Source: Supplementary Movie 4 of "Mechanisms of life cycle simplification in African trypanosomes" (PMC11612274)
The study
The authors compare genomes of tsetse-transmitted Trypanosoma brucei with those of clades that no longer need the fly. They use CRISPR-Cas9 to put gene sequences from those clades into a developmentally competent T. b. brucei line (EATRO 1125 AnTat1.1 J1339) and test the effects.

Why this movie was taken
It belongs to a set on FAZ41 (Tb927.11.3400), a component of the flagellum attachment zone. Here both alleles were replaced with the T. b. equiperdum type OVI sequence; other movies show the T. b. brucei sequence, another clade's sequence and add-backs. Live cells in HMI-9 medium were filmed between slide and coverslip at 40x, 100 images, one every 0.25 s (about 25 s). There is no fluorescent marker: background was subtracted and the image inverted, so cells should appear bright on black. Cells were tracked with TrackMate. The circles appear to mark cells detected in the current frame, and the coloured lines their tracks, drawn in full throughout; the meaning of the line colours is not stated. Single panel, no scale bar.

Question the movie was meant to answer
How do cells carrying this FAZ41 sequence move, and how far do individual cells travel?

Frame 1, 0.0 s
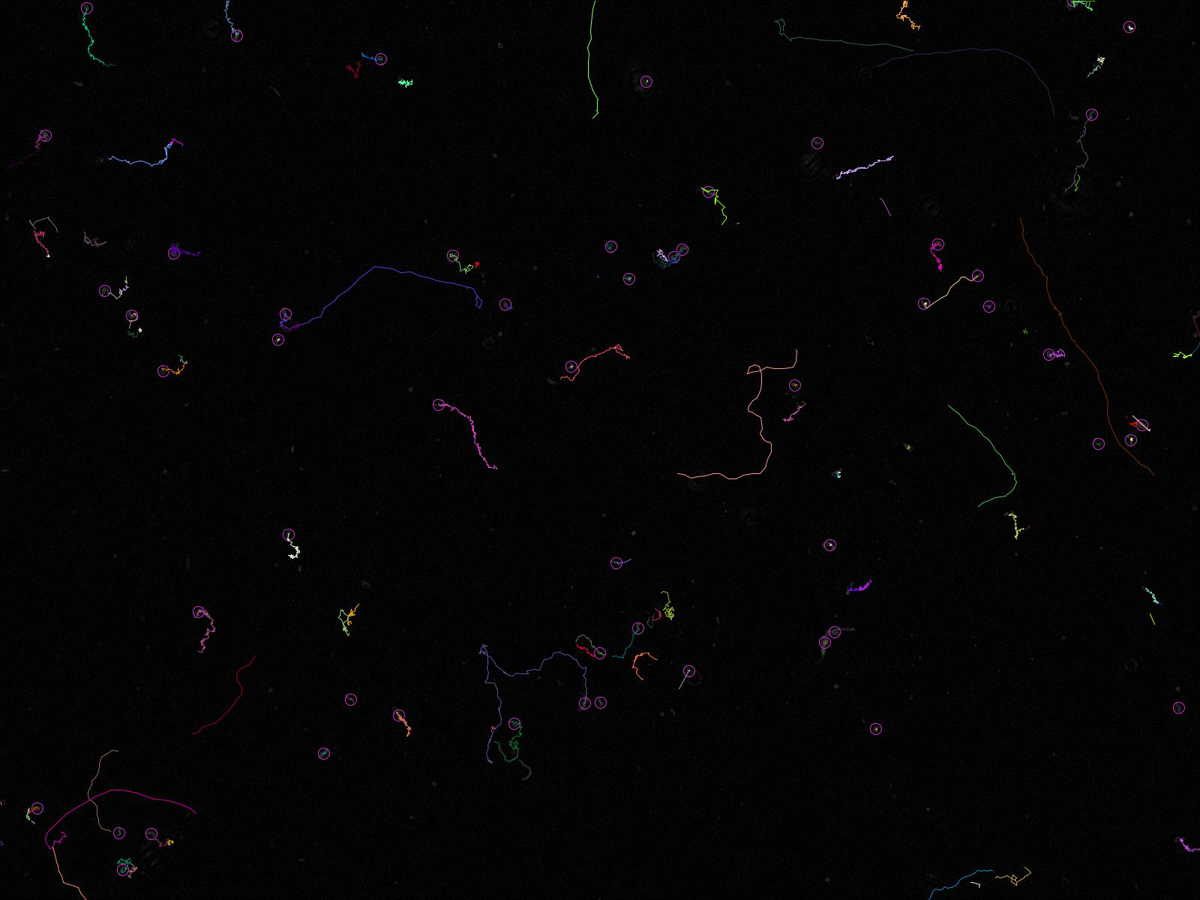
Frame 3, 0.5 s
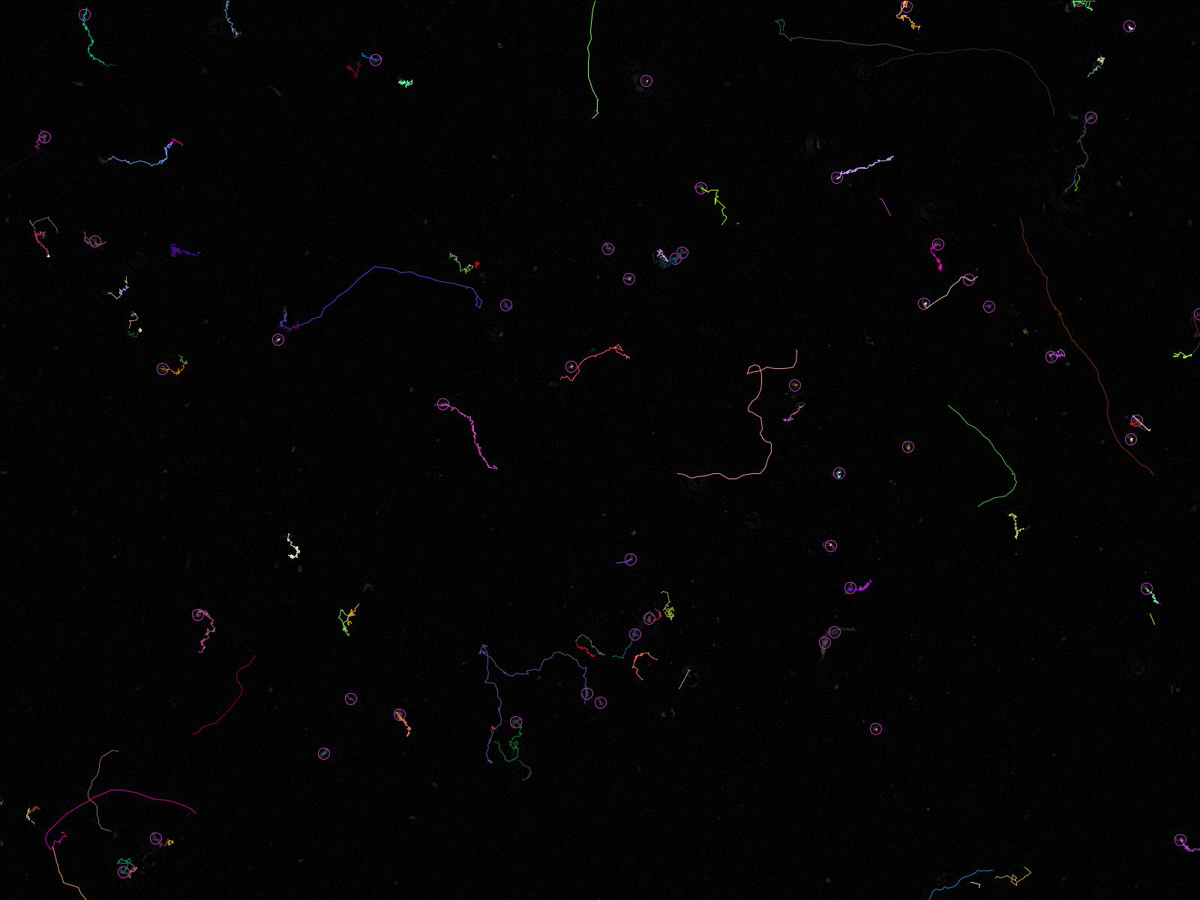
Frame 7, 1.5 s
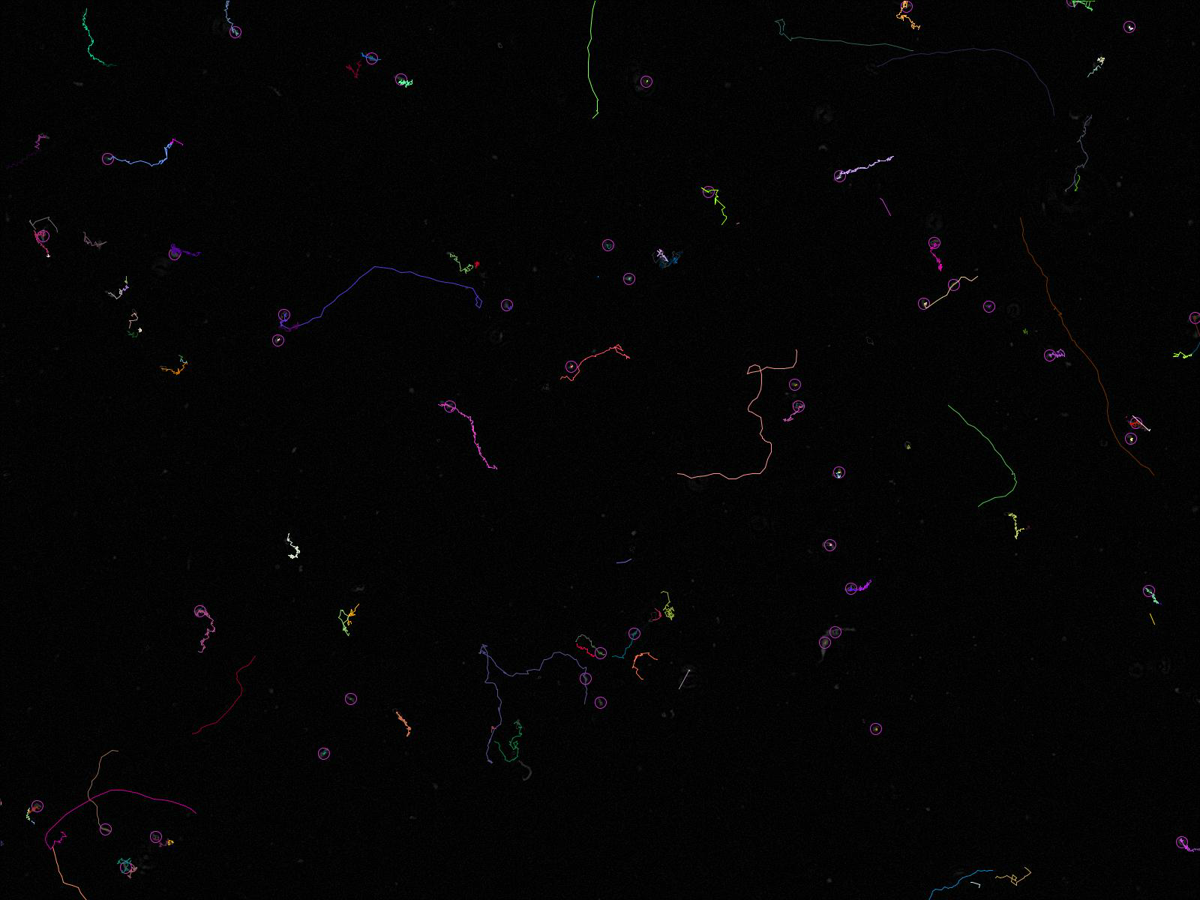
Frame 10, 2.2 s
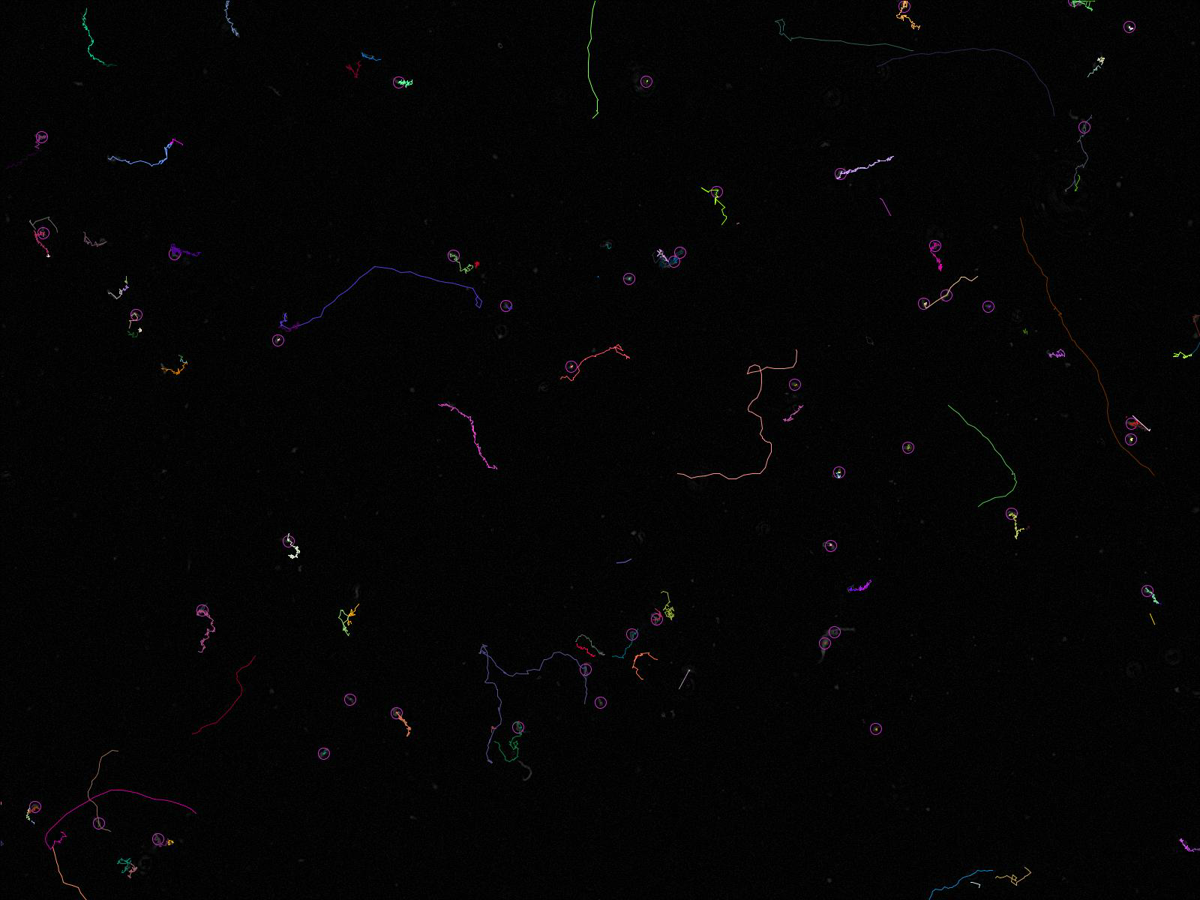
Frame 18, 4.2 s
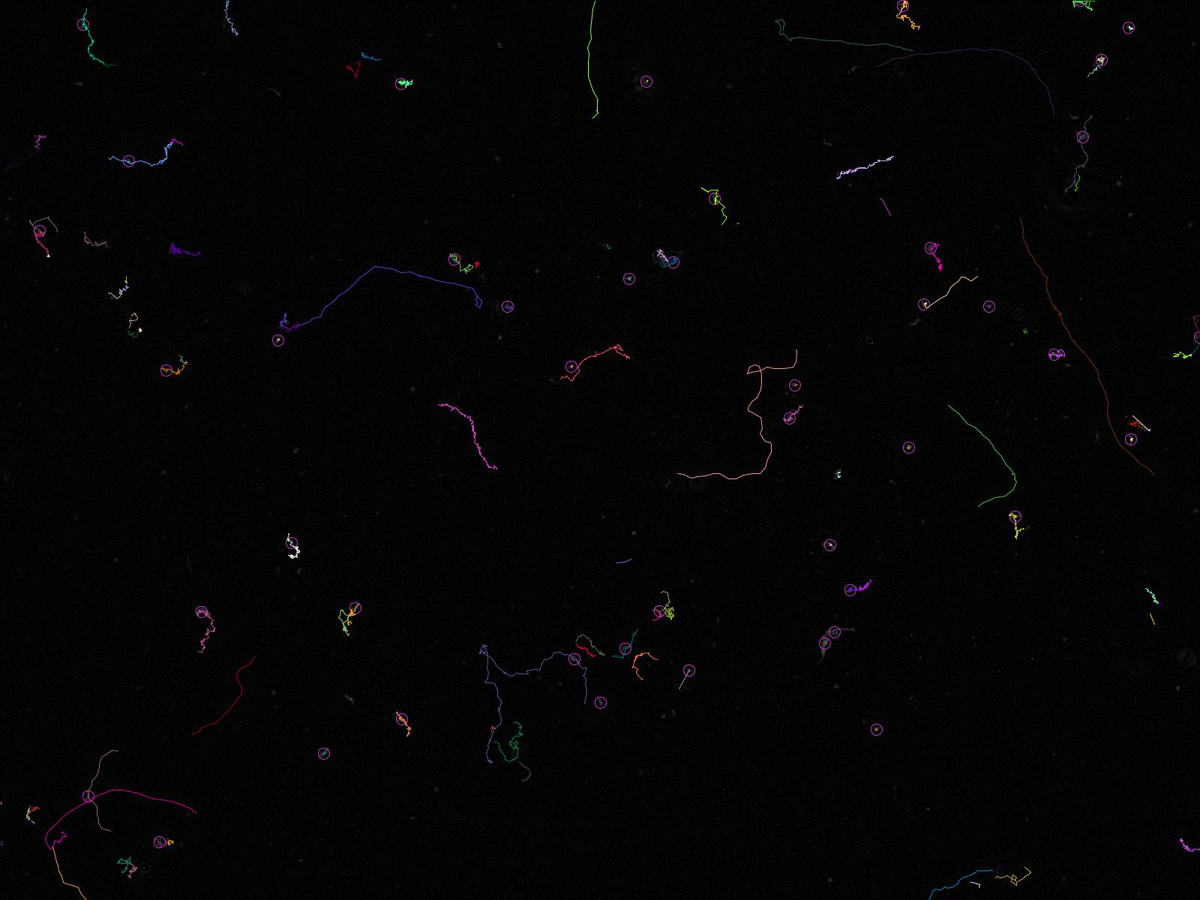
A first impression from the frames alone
The replaced FAZ41 may reduce how often cells run, rather than how fast they run. Seen in the frames: single cells switch between sustained runs and near-zero progress, and several regain close to their earlier pace. The companion-movie comparison in my summary found a smaller share of tracked time in fast swimming here than with the T. b. brucei sequence or the add-back. Speed during runs was similar or slightly higher. Inference: the altered attachment-zone protein would affect entry into, or maintenance of, forward tip-to-base beating rather than force production. A mean-speed or track-length measurement would blend these two effects. One field per line, different cell densities and track breaks make this suggestive only.

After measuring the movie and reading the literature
Fewer parasites run forward in one film
In one film, trypanosomes carrying another clade's version of a flagellum-attachment protein spent about a third as much time swimming forward as comparison cells, with similar speed while swimming, but a second film of cells given what appears to be the same protein sequence showed this only weakly, so the protein is not shown to be the cause.

Two things limit this finding. The BoTat film, whose cells received a FAZ41 with the same five substitutions as OVI (Fig. S4j), shows the effect only weakly. And flagellar beating, the proposed mechanism, cannot be seen at 4 frames/s.

Bloodstream trypanosomes alternate between runs and tumbling (PMC3358310; PMC4752354). In the OVI film this is plain: one cell sat almost still for 9 s, ran at over 30 px/s for about 6 s and stopped; others slowed and regained most of their pace.

Tracking every marked cell, 33 of 89 OVI tracks ever ran, against 76 of 110 with the T. b. brucei sequence and 443 of 583 in the OVI add-back; BoTat gave 29 of 55. OVI cells ran for 13% of tracked time [8-20%], against 37% [29-47%] and 42% [39-45%]. This survives stricter thresholds, drift corrections of different size, removal of non-jittering objects and restriction to isolated cells. Median run speeds overlap, and their order depends on the threshold. So the observation holds for this field. Run share accounts for about two thirds of the gap in mean speed; slower movement outside runs adds some, and top speeds are also a little lower, so speed is not wholly spared.

The reader proposed entry into, or maintenance of, runs. I first found fewer starts and unchanged stops. Isolated cells changed this: against T. b. brucei, start rates overlap and OVI runs end sooner; against the OVI add-back, only starts differ. The two cannot be told apart here.

BoTat ran for 27% of the time [18-37%], not clearly below T. b. brucei or its own add-back (33%). As the two replaced proteins look identical in the alignment, at least part of the OVI deficit may belong to the field, slide or clone. The replicated Fig. 2f does show lower straight-line speed in both lines, rescued by add-back, so a real motility defect remains likely; its division into run share and run speed is unreplicated.

A side result: fluid drifts in the comparison films but hardly in the OVI film. Straight-line speed takes in this flow, and no correction is described. Whether other replicates drifted is unknown.

Nearest known is LC2 knock-down, which raises tumbling while beating stays vigorous (PMC9536576). What is new is a single-field case for FAZ41. Decisive test: drift-corrected state analysis of the existing replicates for both monomorph lines, then high-speed beat imaging.

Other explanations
1. Field, slide, clone or culture-state difference (about 0.45 as main cause). For: one field per line; OVI and BoTat appear to carry the same protein yet differ about 2-fold in run fraction, CIs slightly overlapping. Against: replicated Fig. 2f and add-back show lower motility for both lines.
2. Bulk flow in comparison films (about 0.9 that it inflates distance; about 0.1 that it makes the run-fraction gap). Passive particles move about (-1.0,-5.5) px/s in T. b. brucei, (-1.5,-3.5) in OVI add-back, (-0.5,-2.0) in BoTat and about zero in OVI; BoTat add-back estimate weak. Adding T. b. brucei flow to OVI tracks raises apparent run fraction only from 0.13 to 0.19 [0.12-0.25], not 0.43 as in uncorrected T. b. brucei. It does roughly double T. b. brucei median straight-line speed for tracks >=10 s (3.8 raw, 1.9 corrected, using the smaller track-based drift).
3. Debris or dead cells (about 0.15 as main cause). OVI jitter is lower (0.83 v 1.17 and 1.35 px). Jittering cells only: 0.15 [0.09-0.22] v 0.42 [0.34-0.51]. Weakly moving or dying cells are not excluded.
4. Density and link errors (about 0.1 for run fraction). Isolated cells: OVI 0.12 [0.07-0.19] v 0.43 [0.31-0.57] and 0.47 [0.41-0.52]. They do affect switching rates: T. b. brucei starts fall from 0.113 to 0.054 /s.
5. Slower propulsion (about 0.15 as main cause). Lower top speed and slow-state speed point this way; overlapping median run speeds point against it.

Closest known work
Nearest, opened: PMC9536576. LC2 knock-down cells mostly tumble or swim short distances between tumbles while beat frequency stays vigorous, partly in a FLAM3 knock-down background. Same kind (less persistent swimming, not simply weaker beating); different protein, with beat imaging that is lacking here.
PMC11612274 (source, opened): same lines, lower straight-line speed; states not resolved.
PMC3358310 (opened): two-state run-and-tumble with switching cells; dynein intermediate chain knock-down only tumbles.
PMC4752354 (opened): persistent, intermediate and tumbling classes; proportions vary between strains of one species, and tumblers can briefly reach runner speed. This makes a changed tumbling share ordinary.
PMC10769064 (opened): FLAM8 null bloodstream cells unchanged in speed and linearity; contrast case.
PMC9826329 (opened): no passage on FAZ41. PMC12136433 (opened): simulation, no FAZ41 passage found.
Not opened: PMC5358337, PMC4541047, PMC4406125 (abstracts: FAZ morphology and attachment).
Left as new: only the split of the OVI FAZ41 motility loss into run share and run speed, in one field. Searches found no such analysis for FAZ41.

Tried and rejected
Simple ring correlation gave false circles on magenta tracks (printed output lost; replaced by). 'The effect is mainly on run entry', held after a check, was withdrawn after the isolated-cell and stricter-threshold tests (at 15/8 px/s, starts 0.016 [0.006-0.031] v 0.048 [0.033-0.071]; stops 0.195 [0.090-0.305] v 0.101 [0.068-0.148]). 'Only drift differs' rejected. 'BoTat shows the same strong effect' not supported. No um conversion made.

